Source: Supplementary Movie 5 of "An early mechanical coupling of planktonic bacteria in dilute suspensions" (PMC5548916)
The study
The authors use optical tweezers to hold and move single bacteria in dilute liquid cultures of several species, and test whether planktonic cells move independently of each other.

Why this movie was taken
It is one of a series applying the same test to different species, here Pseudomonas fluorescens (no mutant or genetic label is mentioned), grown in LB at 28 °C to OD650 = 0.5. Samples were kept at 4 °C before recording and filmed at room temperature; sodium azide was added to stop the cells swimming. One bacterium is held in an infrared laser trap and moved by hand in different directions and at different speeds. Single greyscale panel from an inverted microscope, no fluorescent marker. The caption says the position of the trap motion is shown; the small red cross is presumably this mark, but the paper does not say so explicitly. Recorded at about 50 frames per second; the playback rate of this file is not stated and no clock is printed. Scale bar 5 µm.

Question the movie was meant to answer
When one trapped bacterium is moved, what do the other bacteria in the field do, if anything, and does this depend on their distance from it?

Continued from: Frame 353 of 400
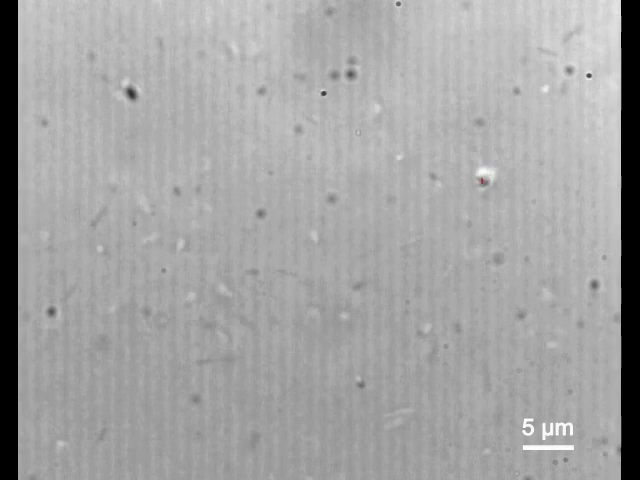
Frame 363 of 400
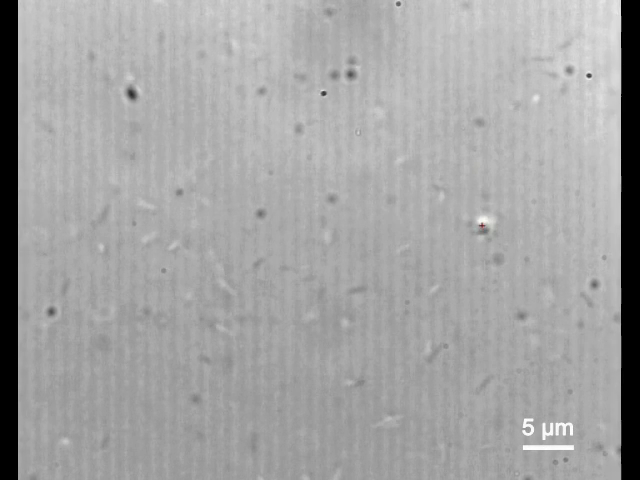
The trap carries its load about 4.5 µm along the line, first about 3.7 µm and then about 0.8 µm more, and free cells move according to where they sit around it. A rod about 5 µm to one side advances about 1.4 µm and slightly inward, part of that while tilting. A dark cell 9 µm behind advances about 1.3 µm, yet a bright cell 8 µm to the side shifts only about 0.4 µm. In viscous liquid, flow along the line of pull is about twice that at the same distance to the side, so unequal responses need not mean selective tethers.

A bright cell 11 µm away, behind, also moves inward by about 0.9 µm, while a pale rod diagonally ahead moves outward by a similar amount. That is the expected flow direction, but these sideways shifts exceed my estimate, leaving unseen matrix, drift or Brownian motion possible.

After the stroke the trap holds for about 0.1 s. New images keep arriving, and the free cells shift by less than about 0.1 µm with no spring-back, so a slow elastic network is again not supported; anything that relaxed within the last stroke image would be missed.

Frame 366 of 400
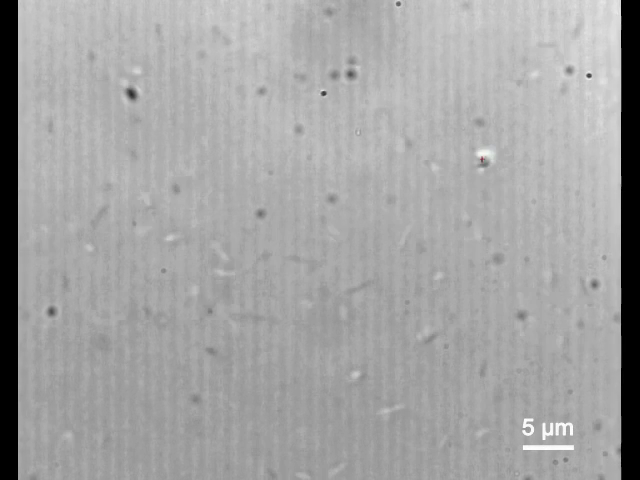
The trap pushes its load another 6.5 µm along the line, about 4 µm then 2.3 µm, with a repeated image between, and the free cells are displaced around it as a viscous liquid would carry them. A rod about 5 µm away, diagonally ahead, first moves forward and about 1 µm outward, then forward and slightly back inward as the load draws level, totalling about 2.8 µm forward. A bright rod behind, 8 µm away at the start, moves about 1.2 µm forward and 0.4 µm inward, near my flow estimate for this load.

A bright cell nearly 14 µm ahead advances about 2.4 µm, which a slack tether could not cause. This and the 1.4–1.6 µm advances of two rods 13–16 µm behind are about twice my estimate or more. Diffusion during time missing between these images, drift, a larger unseen load or a continuous extracellular matrix could each add to flow. Cells 30 µm away shift 1 µm or less in mixed directions, so coupling still weakens with distance.

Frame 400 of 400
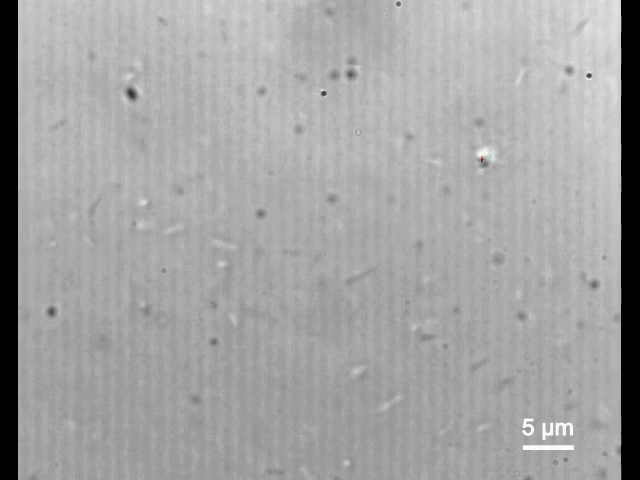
The trap holds its load still to the end of the movie, and with no active pull the free rods return to turning, tipping and slow drift. The nearest, about 5 µm away, moves roughly 0.4 µm and tilts; a pale rod 9–10 µm away turns and shifts about 1 µm. Rods 17, 26 and even 30–40 µm away end up about 0.7–1 µm from where they began, most in one direction, probably the way the trap last went. Because this creep does not weaken with distance, drift of the medium explains it better than a relaxing network. One rod shortens to a spot, probably by tipping end-on.

Early in the hold all the free cells turn and shift at once, near and far, between two images, although neither the trap nor its load moves. They change as much as in a single image of a stroke, so time is probably missing here, and the same abrupt, directionless change during strokes need not be coupling.

Before that jump, several new images show free cells moving by less than about 0.1 µm, and no neighbour is reeled in or springs back; only very fast recoil would be missed. Across the movie, the motion that follows the trap is graded, mostly reversible and strongest nearby, so the cells are mechanically coupled at least through viscous flow. An invisible matrix remains possible, but unproven without a label.

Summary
Azide should stop the flagellar motors of these *Pseudomonas fluorescens* cells by starving them of ion flow, so suspended rods move only by Brownian motion, drift or outside force. Times assume 50 frames per second, about 8 s in all. For the first 1.4 s the trap stays still and free rods wander, with at most a weak shared drift. From about 1.5 s the trap drags its cell in strokes of up to about 16 µm. Rods within 5 µm move 1.4–1.8 µm along a 6 µm stroke and return (frame 84); one then follows a 14 µm stroke by about 5 µm (frame 134). Later strokes repeat this up to about 7.3 s. Rods behind the load move inward on average and rods ahead outward. During the clearest holds (about 3–3.5, 4.2–4.8 and 7.3–8 s), neighbours return to small shifts and turns, without obvious recoil. Stroke images probably skip time: each changes distant cells as much as 0.35–0.4 s of rest, almost regardless of its length, and one such jump comes with the trap still (frame 376). Strokes therefore play too fast; their mean speed was probably nearer 10 µm/s.

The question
Neighbours do not stay independent: many move with the trapped cell, reverse when it reverses and largely stop when it stops. The response weakens with distance. Averaged over strokes, cells within 5 µm follow roughly a quarter of the load's step, those 8–13 µm away a fifth, those 13–20 µm away a tenth, and those beyond 30 µm only 2–4% (about 0.1 µm), far less than their random motion. Fast-turning cells were often lost, so these are approximate. Distance is not the only factor, since direction matters and cells at similar distances respond differently (frames 145, 363). The movie therefore answers whether cells respond clearly, but the mechanism only partly. Fall-off, reversal and prompt stopping fit viscous flow; a soft continuous matrix could give the same pattern, but should recoil when released. Missing time, repeated images, unknown depth and the absence of a cell-free control limit this.

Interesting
First, is the following too strong for flow? It is up to about 1.6 times that expected around a load 2.5 µm wide and about twice that for a single slim rod, with some individual cells higher. An invisible extracellular network (DNA, polysaccharide, flagella or pili) could transmit the excess, but the true load size and diffusion in the missing time could also explain it. In dilute *Bacillus subtilis* suspensions, a DNA network holds early aggregates together until DNase is added [PMC9966259]. My confidence here is low. Washing, DNase or polysaccharide-degrading enzymes, mutants lacking appendages, and tracer beads dragged at matched speed and size would separate these.

Second, the trapped body is already about 2.1 × 2.5 µm in the image before any pull, widens to about 3 µm by frame 145, and is back to about 2 µm wide at the end. It may briefly collect cells or sticky matrix, but a tilt in the beam explains a reversible change as well. DNA and membrane dyes, and drag measured over time, would test this.

Third, two cells about 23–24 µm away advance on outward strokes but barely return by frame 353. A slow drift in that direction, continuing through the missing time, is likeliest; links that slip or engage in one direction are speculative. Symmetric strokes repeated in both directions, with beads reporting drift and every frame time-stamped, would distinguish them.

